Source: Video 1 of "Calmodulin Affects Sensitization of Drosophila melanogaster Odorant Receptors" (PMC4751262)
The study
The authors stimulate Drosophila odorant receptors repeatedly and weakly, in CHO cells and in olfactory sensory neurons of excised, cut antennae, and test whether responses change with repetition and whether calmodulin plays a part.

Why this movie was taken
It is an example recording of an Or22a neuron expressing the calcium sensor GCaMP3.0 (Or22a-Gal4, UAS-GCaMP3.0; brighter when calcium rises), ex vivo, 60x objective. Left: fluorescence in grey, 0-550 counts. Right: the same field as change from baseline (ΔF/F), black/blue low to red/white high, 0-130%. The paper distinguishes the soma, the outer dendritic segment reaching the rim of the antennal cut, and the inner dendritic segment between them. Stimuli (VUAA1, an agonist, or the odour ethyl hexanoate; which is not stated) were given 100 s apart. Imaging was at 0.2 Hz, so probably 5 s per frame. It probably matches Figure 5, a neuron in 10 µM W7, a calmodulin inhibitor, but this is not confirmed. Scale bar length not given.

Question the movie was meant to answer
How does the calcium signal behave in each part of the neuron during repeated stimulation?

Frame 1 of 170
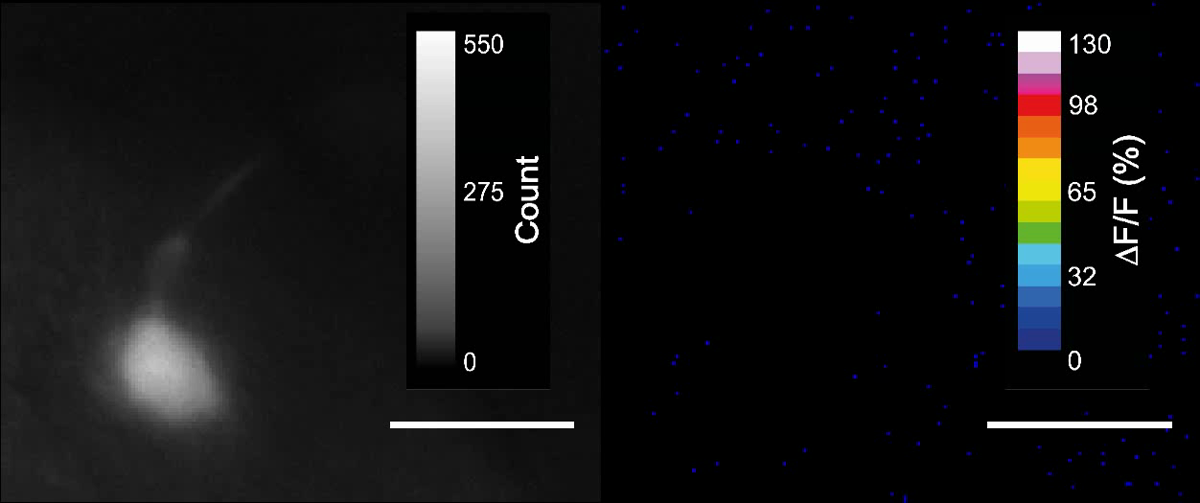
This is a single Or22a olfactory sensory neuron in a cut antenna, resting before any visible response. Its soma gives rise to an inner dendrite, the short, thicker neck, which narrows into a thin outer dendrite, the modified cilium that normally lies in the sensillum lymph. No axon can be followed here.

From other work, Or22a and the co-receptor Orco assemble in the outer dendrite into a ligand-gated cation channel. Ethyl hexanoate opens it through Or22a and VUAA1 through Orco. Cations, including calcium, enter and depolarise the cell, and voltage-gated channels or internal stores may add calcium in the inner dendrite and soma. Calmodulin can bind Orco, so calcium entry could feed back on the channel's sensitivity. Repeated weak stimuli test whether the neuron's responses grow, fade or stay constant, and where. If W7 is present, calmodulin feedback should be impaired.

GCaMP3.0 now reports baseline calcium: soma and dendrite are visible in raw fluorescence, yet neither shows any rise in ΔF/F, where only scattered noise pixels appear outside the cell. The soma's greater brightness probably reflects its larger, sensor-filled volume, since raw counts cannot compare calcium between compartments of such different thickness.

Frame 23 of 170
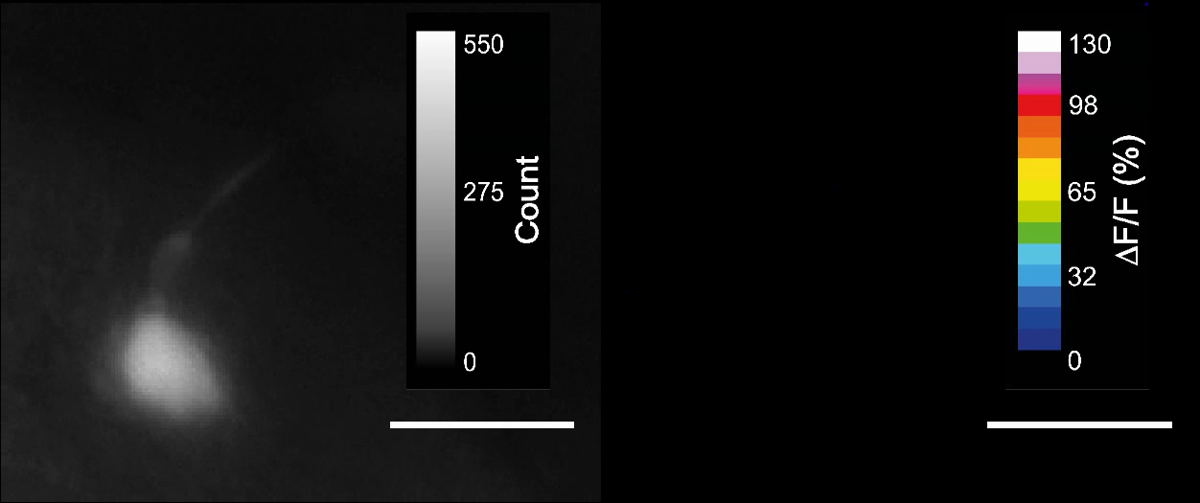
The neuron stays at rest. Over about 110 s, if frames are 5 s apart, neither the soma, the inner dendrite nor the outer dendrite shows a sustained rise in GCaMP3.0 signal. ΔF/F stays empty over the cell, and the soma's total raw light changes by only about 1%. The soma does begin to shift or change shape: its flank on the side toward which the dendrite leans brightens by about 13% while the opposite flank dims by about 6%, so light moves across it without a net calcium rise.

This steadiness suggests that calcium leaking in, including any through spontaneously opening Or22a/Orco channels, is balanced by pumps and exchangers that remove it. The excised cell therefore shows no sign of the progressive calcium overload expected from serious cutting damage. If W7 is already present, it is not visibly driving resting calcium upward. Spontaneous firing is not excluded, because brief, small transients could be missed at this sampling rate, and falls below baseline would also appear black in ΔF/F.

The interval is slightly longer than the stimulus spacing, but the first stimulus time is unknown. This could be a pre-stimulus baseline, or a weak stimulus may have failed to evoke a detectable response.

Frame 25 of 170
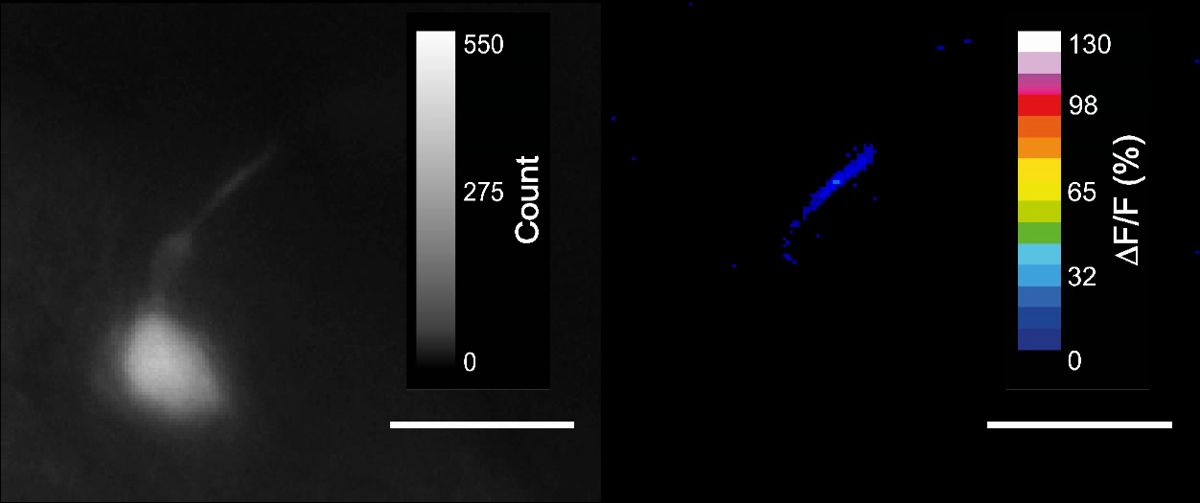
The neuron has begun its first visible calcium response, and it starts in the outer dendrite. GCaMP3.0 signal rises along nearly the whole visible length of this segment within one sampling interval, by roughly 10-20% with a slightly higher spot midway. Only scattered pixels respond at the distal end of the inner dendrite, and the soma shows no detectable rise.

This order fits a stimulus opening Orco-containing channels in the ciliary membrane, so that calcium enters there directly. The near-simultaneous rise along the segment suggests many channels opening along it rather than a wave from one point, though about 5 s between frames could hide a fast wave. The thin dendrite's high surface-to-volume ratio would also make a small influx register early, while the same influx would be diluted in the soma. Stimulus timing is not shown, so a spontaneous event remains possible. The inner dendrite's patchy signal may be early spread or noise.

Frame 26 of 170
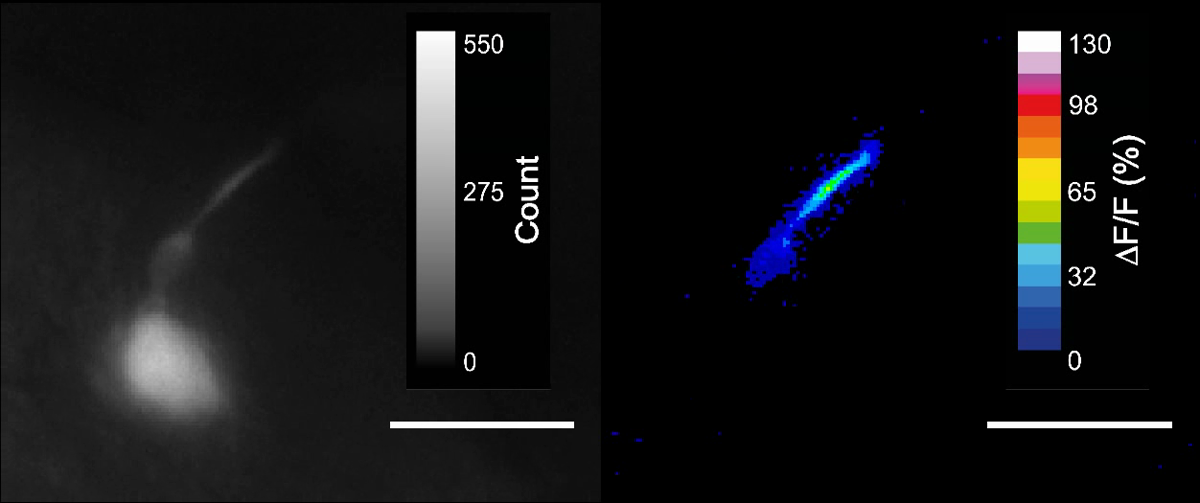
Calcium is still building in the outer dendrite, so entry there continues to outpace removal. Over about 5 s, GCaMP3.0 signal climbs from roughly 10-20% to about 30-60% above baseline, highest midway along and weaker toward the tip and the base. The mid-segment peak may reflect denser open channels, but dim raw signal near the tip, where background dilutes ΔF/F, could also produce it.

The inner dendrite has now joined, with a continuous rise of about 10-20%, slightly higher where it meets the outer segment. The scattered pixels there in the last frame were therefore probably an early response rather than noise. Buffered calcium could diffuse a few micrometres in this time, but depolarisation opening voltage-gated channels, or release from stores, would also fit. The soma still shows no detectable rise. Any calcium reaching it is probably diluted or buffered below detection, and there is no sign yet of strong calcium entry across its own membrane.

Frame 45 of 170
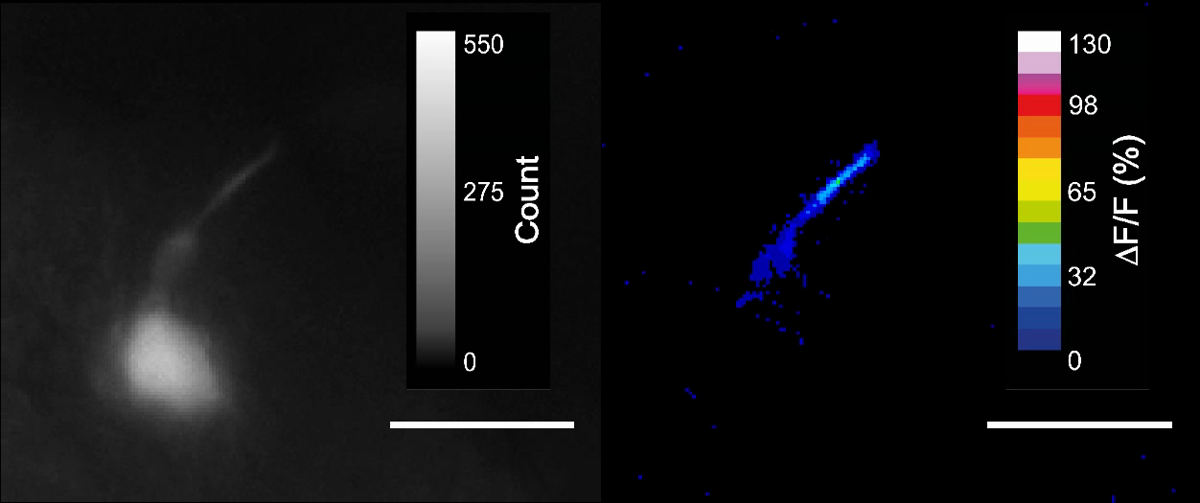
The neuron has cleared most of its first calcium load and is now responding again. Outer-dendritic GCaMP3.0 signal fell over tens of seconds to roughly 10% above baseline, while the inner dendrite faded to scattered low pixels. The cell therefore removes calcium faster than it enters once drive weakens, probably through pumps and exchangers as channels close. Slow agonist washout could prolong this decay. A small residue persisted until the next rise.

The new rise is again strongest midway along the outer dendrite, at about 30-45%, and the inner dendrite refills to roughly 10-20%. It comes about 100 s after the first onset if frames are 5 s apart, matching the stimulus spacing and making spontaneous activity less likely. The channels evidently remain excitable, but residual calcium and uncertain timing prevent judging sensitization or adaptation yet. The soma still shows no convincing rise; pixels along its edge near the inner dendrite could reflect slight movement.

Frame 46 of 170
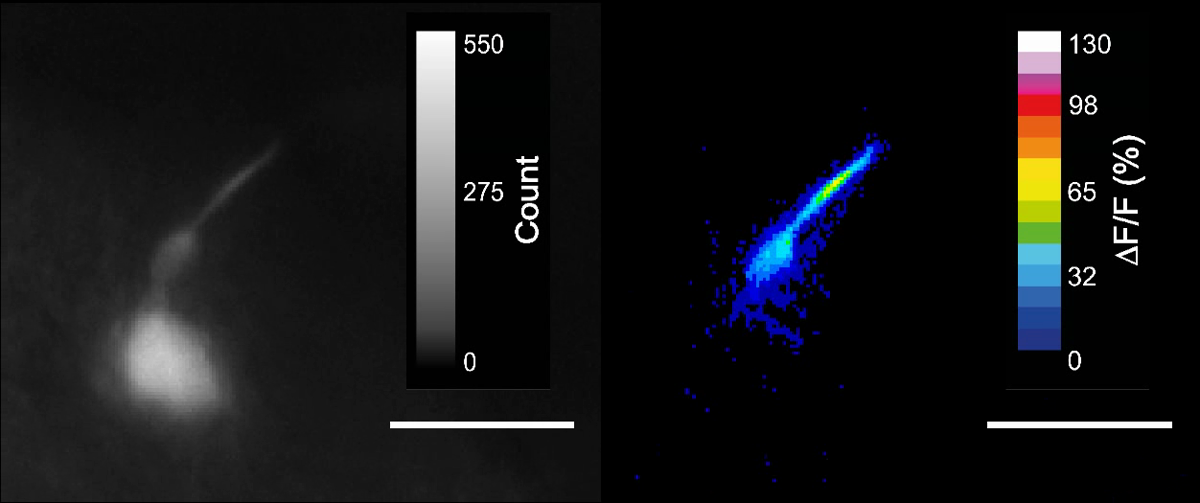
The second response is now strengthening in both dendritic segments, so calcium entry or release still outpaces removal. Midway along the outer dendrite, GCaMP3.0 signal climbs from about 30-45% to 55-70% above baseline within one interval. The inner dendrite rises from about 10-20% to 25-45%, highest beside the outer segment and fading toward the soma.

That gradient fits calcium or depolarisation arriving from the cilium. However, the inner dendrite is much thicker, so matching its rise by diffusion alone would require a large calcium supply from the thin outer segment. Voltage-gated entry or store release within the inner dendrite therefore probably contributes.

If stimuli are exactly 20 frames apart, frame 26 is the matching moment of the first response, and the inner dendrite is now clearly higher. This hints at a stronger second response, but residual calcium and uncertain timing, with peaks not yet compared, leave sensitization unproven. The soma interior still looks empty in ΔF/F, yet its raw light has risen by about 5% on both sides at once, just under the display's first step. A rise so even across the cell body is unlikely to be light scattered from the dendrite, so a small somatic response has probably begun. The flank patch was already brightening before any stimulus response and mainly marks slow movement of the soma.

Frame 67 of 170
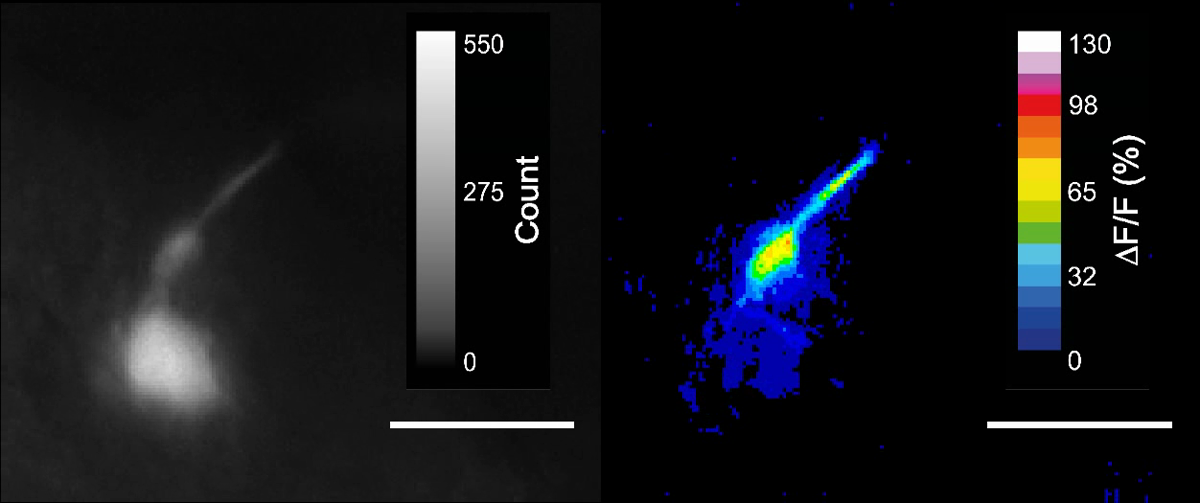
The neuron has recovered from its second response and is now in a third, with the inner dendrite amplifying most strongly. During the second, the outer dendrite was already declining while the inner dendrite still rose to about 45-50%, so the inner segment lags. Both then cleared over tens of seconds, leaving roughly 15-25% midway along the outer dendrite and 10% in the inner.

Now GCaMP3.0 reaches about 65-75% above baseline in the inner dendrite, matching or exceeding the outer dendrite, which returns to about 55-75%. Growth confined to the inner segment suggests local voltage-gated entry or store release beyond diffusion from the cilium. Residual calcium of about 10% is too small to account for it by simple addition, though it may prime release, and the sensor's nonlinearity could exaggerate it. Receptor sensitization is not shown, because the outer dendrite barely grew; if W7 is present, that would fit impaired calmodulin feedback.

The soma responds too. Its raw light rose by about 8-10% across the cell body in the second response and is now up by about 9-12%, nearly equal on both sides. Tissue at a similar distance from the inner dendrite but off the cell brightens by less than a tenth as much, so scattered light cannot explain it; calcium or depolarisation probably reaches the soma.

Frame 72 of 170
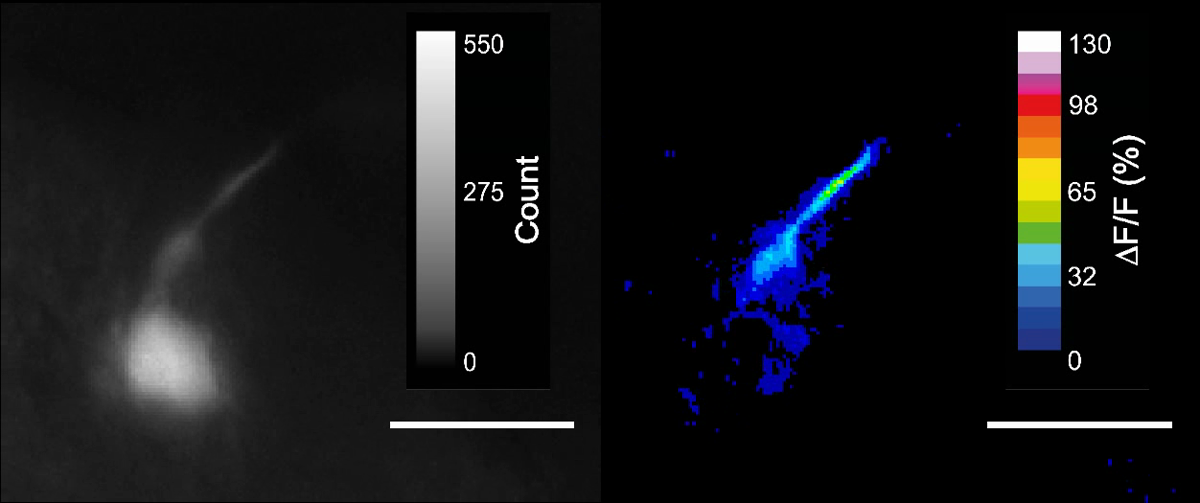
The neuron passes the peak of its third response and begins recovering, with the inner dendrite clearing faster than the outer. Inner-dendritic GCaMP3.0 holds near 65-80% above baseline for one more interval, then falls to about 30-40% over the next 20 s or so, while mid-outer dendrite declines only to about 45-65%.

Membrane extrusion alone should empty the thin outer segment faster, so its persistence suggests continuing entry, probably through Or22a/Orco channels still open, or weak extrusion there. The inner dendrite's rapid fall while the outer stays high strengthens the case for its own calcium source, perhaps voltage-gated channels closing as depolarisation wanes, with pumps, ER or mitochondria then removing the load.

The soma's roughly 10% rise fills most of the cell body around the inner-dendritic peak, then retreats to patches. A 10% rise in such a bright soma is substantial light, so scatter is unlikely to explain it all, and a small somatic response now seems probable.

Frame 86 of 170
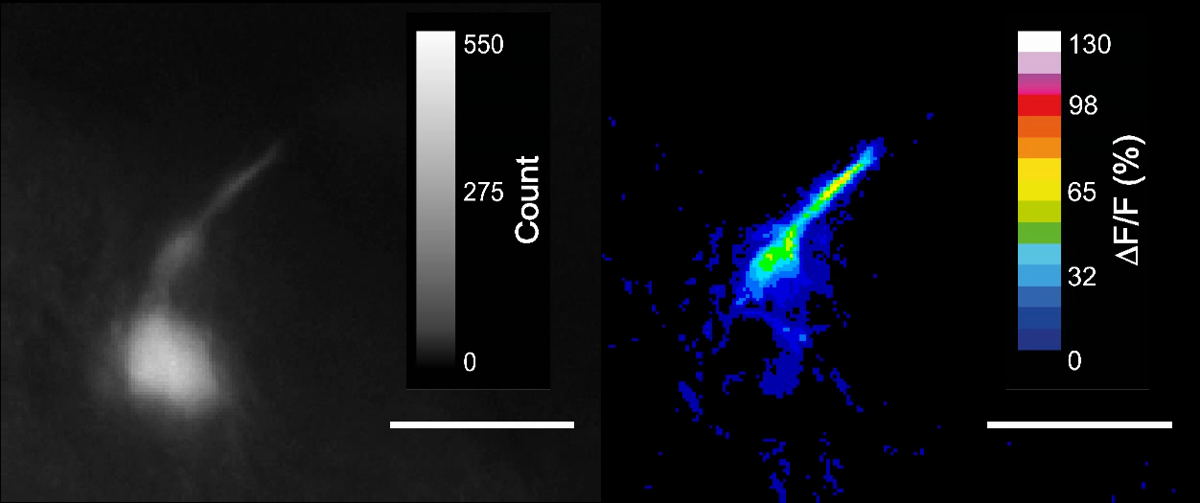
The neuron finishes recovering from its third response and begins a fourth, again about 100 s after the last onset if frames are 5 s apart. During recovery the inner dendrite clears to about 10-20%, but the mid-outer dendrite stays near 35-45%, well above the residue left after the first and second responses. Calcium, or the drive for its entry, is therefore accumulating in the cilium. Lingering agonist, channels that close slowly or weakening extrusion could each explain this. If W7 is present, it might slow calmodulin-activated calcium pumps, but drift in the dim baseline is not excluded.

The outer dendrite stirs first, while the inner is still low. GCaMP3.0 then reaches about 65-75% mid-outer and 45-60% in the inner dendrite. Much of the outer level is carried over, so it does not show stronger receptor activation, whereas the inner rise is mostly new and fits recruitment of its own calcium source.

The soma's flank patch persisted through recovery, but that flank has brightened steadily since before the first response while the opposite flank dimmed, so its persistence mainly reflects the soma moving. The cell body as a whole now gains about 5% on both sides within one interval, which movement would not do, so a somatic response is starting again.

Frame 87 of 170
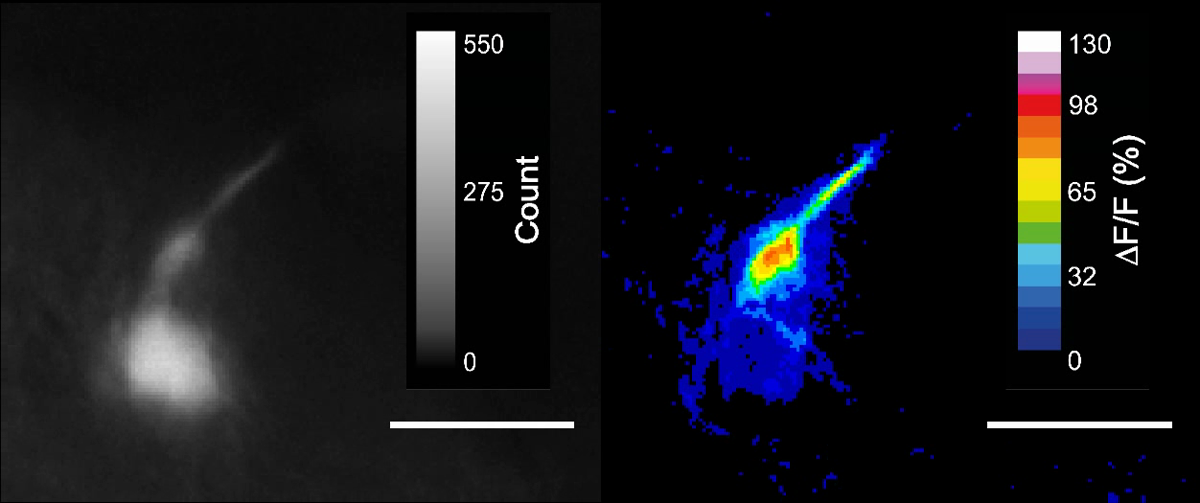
The inner dendrite is now driving the fourth response. Within one interval its GCaMP3.0 signal jumps from about 45-60% to 65-90% above baseline, while the outer dendrite gains nothing and mid-segment even slips slightly, to about 55-70%. Calcium entry and removal are therefore roughly balanced in the cilium while the inner segment still gains.

ΔF/F shows a lower stretch, about 35-45%, where the outer dendrite meets the inner. This dip is weak evidence for a separate source, because the thin base is so dim that background dilutes it; once local background is removed, most of the dip disappears. The stronger argument is volume: the Or22a inner dendrite holds about twice the volume of the outer (PMC8410077), yet it gains strongly while the cilium does not. Voltage-gated entry or store release there is therefore the likelier cause. The inner peak now exceeds the third response, so growth across repeats continues mainly there.

The soma fills almost throughout, its raw light up by about 11-14% on both sides from just before the response. This recurrence, far larger than the glow off the cell at a similar distance, supports a real somatic response.

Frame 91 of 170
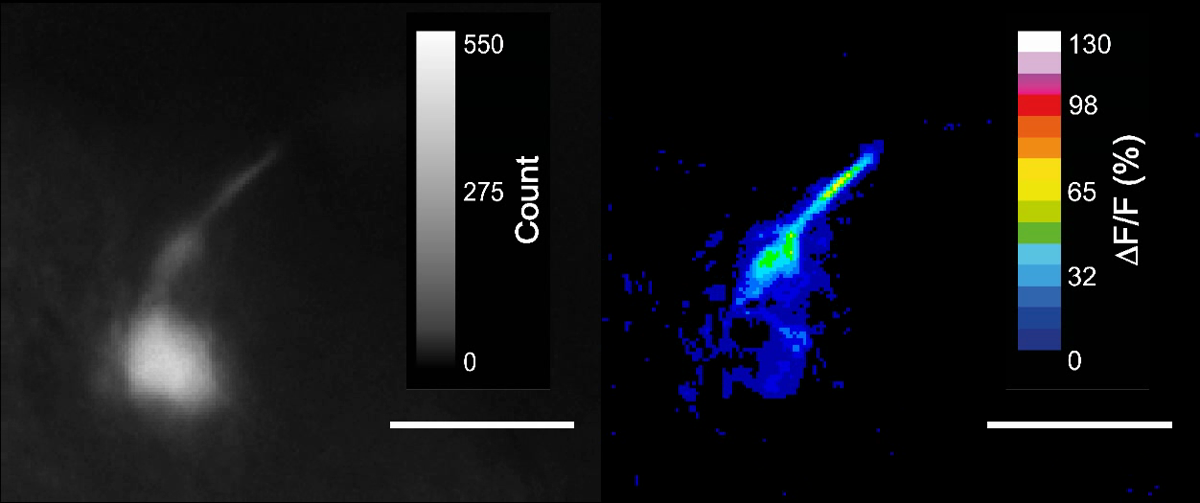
The neuron repeats the recovery pattern of its third response: the inner dendrite sheds calcium quickly while the cilium stays loaded. Inner-dendritic GCaMP3.0 holds at about 65-85% above baseline for one more interval, then drops stepwise to roughly 35-50% within about 15 s. The mid-outer dendrite barely leaves 55-70%. The larger inner response has therefore not obviously disabled local clearance, and closing voltage-gated channels or ending store release probably lets pumps and ER or mitochondrial uptake win. The sustained outer level still suggests prolonged Or22a/Orco opening or poor extrusion, and these cannot be separated here. The outer dendrite's base also sinks slightly, so the plateau is confined mainly to the middle.

The soma peaks one interval after the last frame, about 14-18% above its level just before the response, and is nearly unchanged in the next interval although the inner dendrite has already begun to fall. Scattered light should fall together with its source, so this slight lag favours real somatic calcium. The soma then declines on both sides; only one side empties in ΔF/F because the shifting cell body has lowered that side's starting level.

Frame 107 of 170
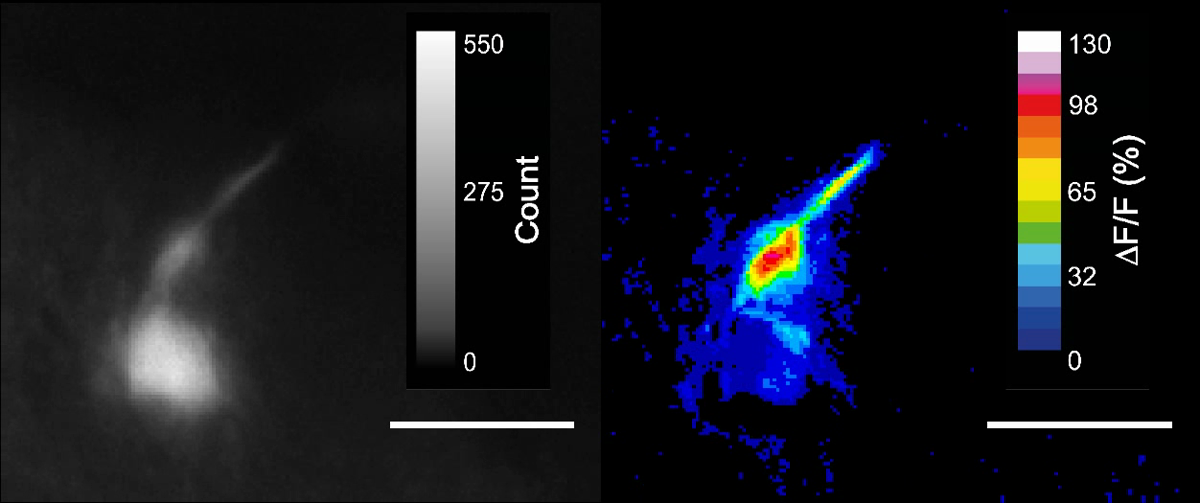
The neuron settles onto a raised calcium plateau, then launches a fifth response dominated by the inner dendrite. Inner-dendritic GCaMP3.0 signal falls to about 20-30% above baseline within some 25 s of the previous frame, then stays almost flat for roughly 40 s, while the mid-outer dendrite holds near 45-55%. Slow clearance of a leftover load should keep declining, so the flatness suggests a new balance between persistent entry, perhaps through channels still open, and extrusion. Baseline drift could mimic this.

Within about 15 s the inner dendrite then reaches about 80-105%, its highest yet and bright in raw fluorescence, while the outer dendrite regains only about 55-70%. Part of the higher inner peak is its higher starting level, but most is new calcium, probably from voltage-gated entry or stores. The outer ceiling offers no evidence of stronger receptor opening, although sensor saturation or background could hide it.

The soma brightens again, by about 12-15% on both sides, so it is responding too. Its flank reads higher, about 30-40%, mainly because the soma has shifted toward that side.

